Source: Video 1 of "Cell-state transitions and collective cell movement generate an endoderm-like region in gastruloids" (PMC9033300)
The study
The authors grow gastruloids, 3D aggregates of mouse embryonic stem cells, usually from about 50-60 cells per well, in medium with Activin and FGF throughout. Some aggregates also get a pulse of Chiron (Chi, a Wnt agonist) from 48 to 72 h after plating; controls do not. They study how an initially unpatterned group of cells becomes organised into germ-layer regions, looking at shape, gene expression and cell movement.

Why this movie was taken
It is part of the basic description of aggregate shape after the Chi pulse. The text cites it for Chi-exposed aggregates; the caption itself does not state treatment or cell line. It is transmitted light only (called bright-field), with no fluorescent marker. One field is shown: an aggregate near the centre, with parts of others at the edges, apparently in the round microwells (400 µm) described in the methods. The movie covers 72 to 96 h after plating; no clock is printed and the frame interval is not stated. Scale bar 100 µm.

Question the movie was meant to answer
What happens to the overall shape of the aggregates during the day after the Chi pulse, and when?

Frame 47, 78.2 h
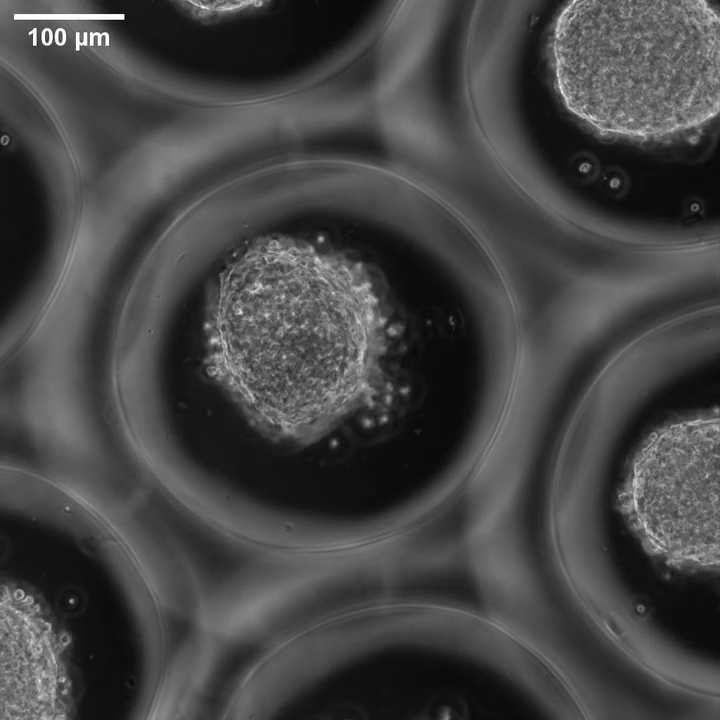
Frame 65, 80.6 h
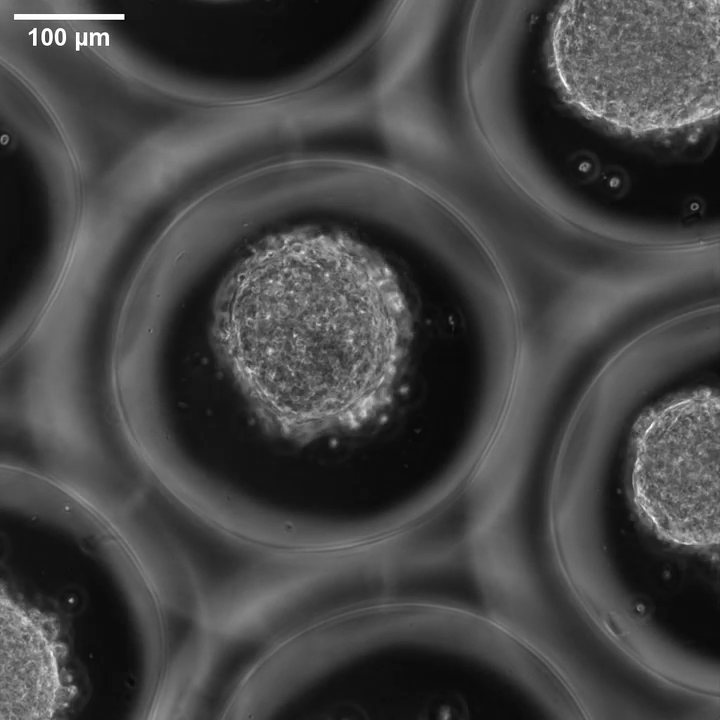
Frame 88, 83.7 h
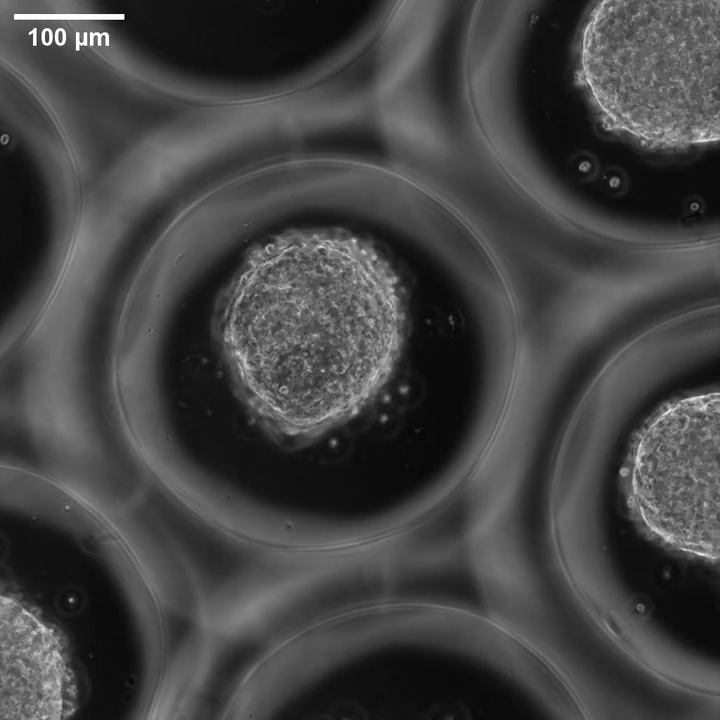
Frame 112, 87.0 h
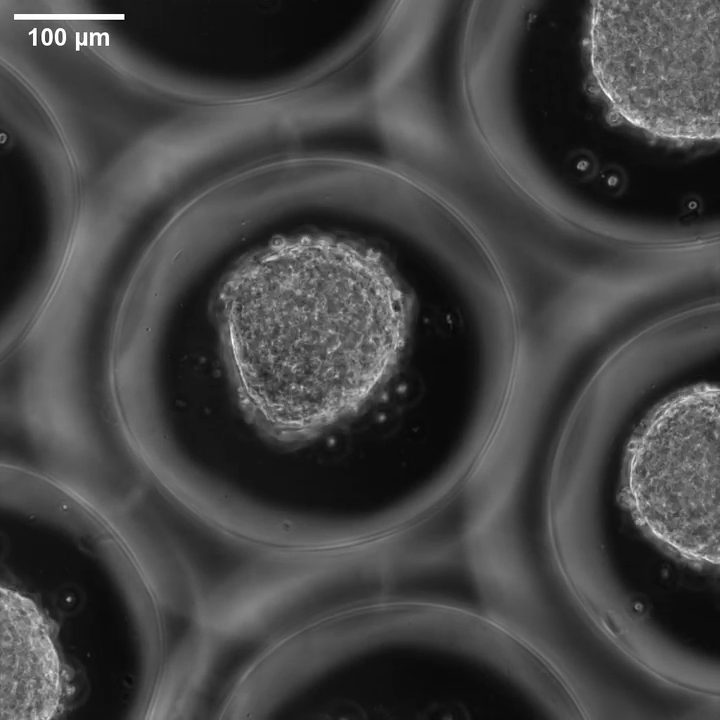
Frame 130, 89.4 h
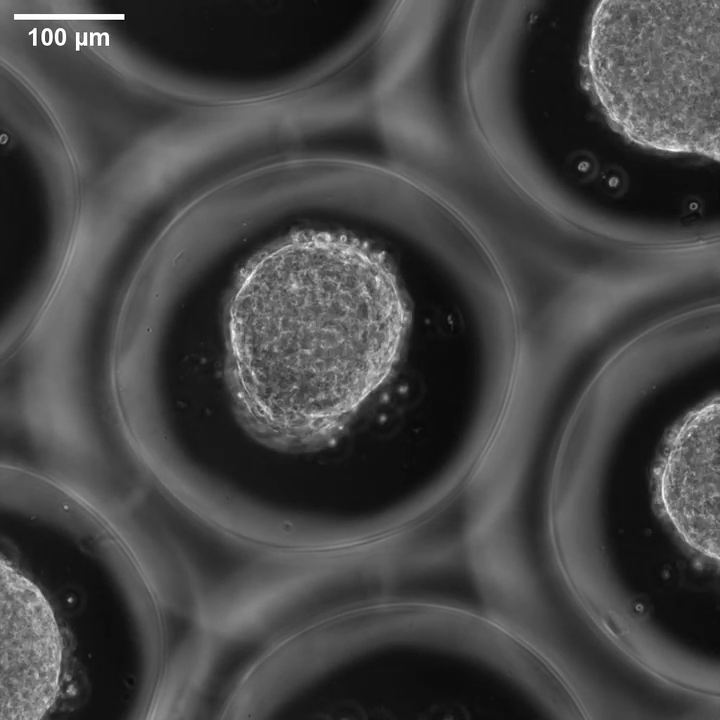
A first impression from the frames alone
The future lobe end may be pinned to the well floor from about 78 h, before the lasting taper. The notes date the persistent asymmetry from about 82 h and treat the 78 h stretch as a separate, reversed event. In the close-ups a small pointed skirt is already present at 78.1-79.4 h at the end that stayed still during that stretch. The core rounds up around 80-81 h, but a ragged tip remains there. The 83.7-87 h taper and the 89 h cap form at the same spot. Compared with the well wall and stationary loose cells, the tip stays within roughly 10 µm from 78 h to about 90 h, then advances perhaps 20 µm as the lobe forms. Seen: the tip's location and persistence. Inference: a few cells may attach to the floor and act as a mechanical anchor that fixes where the pole forms or is stabilised. The companion E-cadherin patch described in the notes later moves toward this end. The two deformations would then be linked, and the axis would be partly set by contact rather than being purely self-generated. Alternatively, E-cadherin-rich cells already near the lower surface make the tip themselves.

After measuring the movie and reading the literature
A still edge marks one gastruloid's future tip
In the one mouse gastruloid that could be followed, a thin skirt of cells left behind when the body shifted stayed almost still for about 13 hours on the side where the pointed end later formed, but a patch of E-cadherin was already off-centre on the lower side hours earlier, so attachment was not the first sign of asymmetry, and attachment itself was never shown.

Limits first: floor attachment was not, and cannot be, tested in these movies, and everything below comes from one aggregate.

The claim: from about 78 h a small skirt at the end that later carries the lobe stays put, perhaps because cells stick to the floor, and this partly sets the axis.

What is seen. The skirt is real. Between 75 and 79 h the body moves about 50 µm across the well while its lower edge moves only 15 µm and stops, leaving a thin tail. For 13 h the edge straight below holds within about 6 µm; the 13 other directions measured on the lower and left rim range 8-20 µm. Taper and lobe form on the same side. Against the claim: the most protruding point slides 20-30 µm along the rim; a second pointed corner, upper left at 77.5-79 h, vanishes, so one of two corners matches the pole; the late 'advance' of 22 µm equals a 23 µm shift of the body; and the one neighbour with a visible lobe showed no earlier still skirt, though partly out of field.

What it means. Video 3 appears to be the GFP channel of this aggregate. The E-cadherin patch that fills the final lobe is already about 19 µm off-centre, down and to the right, at 73 h, before the skirt exists. Contact at 78 h therefore did not begin the asymmetry here; earlier contact is not excluded. The skirt is not made by the E-cadherin-rich cells: it has near-medium GFP, with the patch centre 68-88 µm away until about 88 h. The patch reaches the tip region at about 90-94 h. The paper reports E-cadherin polarisation ahead of shape, and tissue flow towards the tip, in other aggregates.

What goes against my reading. The patch first pointed to 54-64°, the final lobe to 120-127°. The skirt's apex reached 99° by 80 h and the patch caught up only at 84-85 h. Attachment might thus turn or stabilise an existing axis. Rolling or body shift would do the same, and there is no depth information. Adhesion after Chi is known on coated surfaces, but these wells are low-adherence, and still debris shows that stillness alone proves no attachment. The Methods mention registering out rapid rotations in the two-photon movies.

Verdict. Same-side coincidence of early skirt and later pole: seen, 1 of 1. Anchoring and any causal role: untested. Contact at 78 h as origin: contradicted by timing, 1 of 1. I found no still skirt in the parts of the source I examined; Fig. 2 and the figure supplements were not opened. Modest interest, mainly as a caution that aggregates in microwells may not float freely.

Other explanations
1) Weak floor attachment steers or stabilises the pole without starting the asymmetry (about 20%). For: body moves 50 µm, edge 15 µm, then holds within about 6 µm for 13 h; apex bearing leads patch bearing; shift at 92-94 h looks like release; post-Chi gastruloids gain adhesion to coatings (PMC13752376). Against: low-adherence wells; apex slides 20-30 µm; no z-data; loose debris also lies still for hours. 
2) Contact alone sets the axis (about 5%). Against: patch off-centre before the skirt (1 of 1). Earlier floor contact, before 72 h, is not excluded. 
3) E-cad-rich cells make the early skirt (about 3%). Against: near-medium GFP and 68-88 µm separation. Holds for the lobe after about 90 h. 
4) Well geometry or gravity only: the skirt is the lower margin of an aggregate resting on a curved wall (about 12%). For: most of the lower rim is quiet, not one point. Needs z-imaging.

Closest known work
Nearest opened: PMC9033300 (source; passages and figures) - same aggregate, taper and E-cad transport, nothing on attachment found; and PMC13752376 (opened, passages) - on laminin gastruloids attach and form several poles, on fibronectin or collagen one elongating pole, with adhesion to non-laminin coatings only after Chi. Differs: deliberate coatings, another protocol. Left as new: only the description, in one aggregate on a low-adherence well, of a trailing still skirt on the future pole side. 
Abstracts only: PMC11607688 (autonomous polarisation), PMC12516319 (mechanical constraint in hydrogels), PMC5702072 and PMC4692741 (polarity without localised external signals), PMC6176930 (confinement controls brachyury patterning in 2D). 
Sagy et al. 2019, cited in the source for contact with confinement and T-Bra, was not found by search and is unread; it may reduce the novelty further.

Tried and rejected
Segmentations discarded or limited: global threshold missed the top; background subtraction overshot (17; a check returned nothing); texture inscribed-circle failed (23, numbers not used). All-round edge tracing failed on top and right rims (22), so stillness is compared over 75-195° only. Frame-border angles in Videos 6 and 8 (27) were too inconsistent to give a rotation; only visible tilt and the Methods statement are used. Upper-right neighbour (26): lobe at lower right from about 89-90 h, moving outward, no earlier still skirt seen, partly out of field. Floor contact cannot be measured in transmitted light.

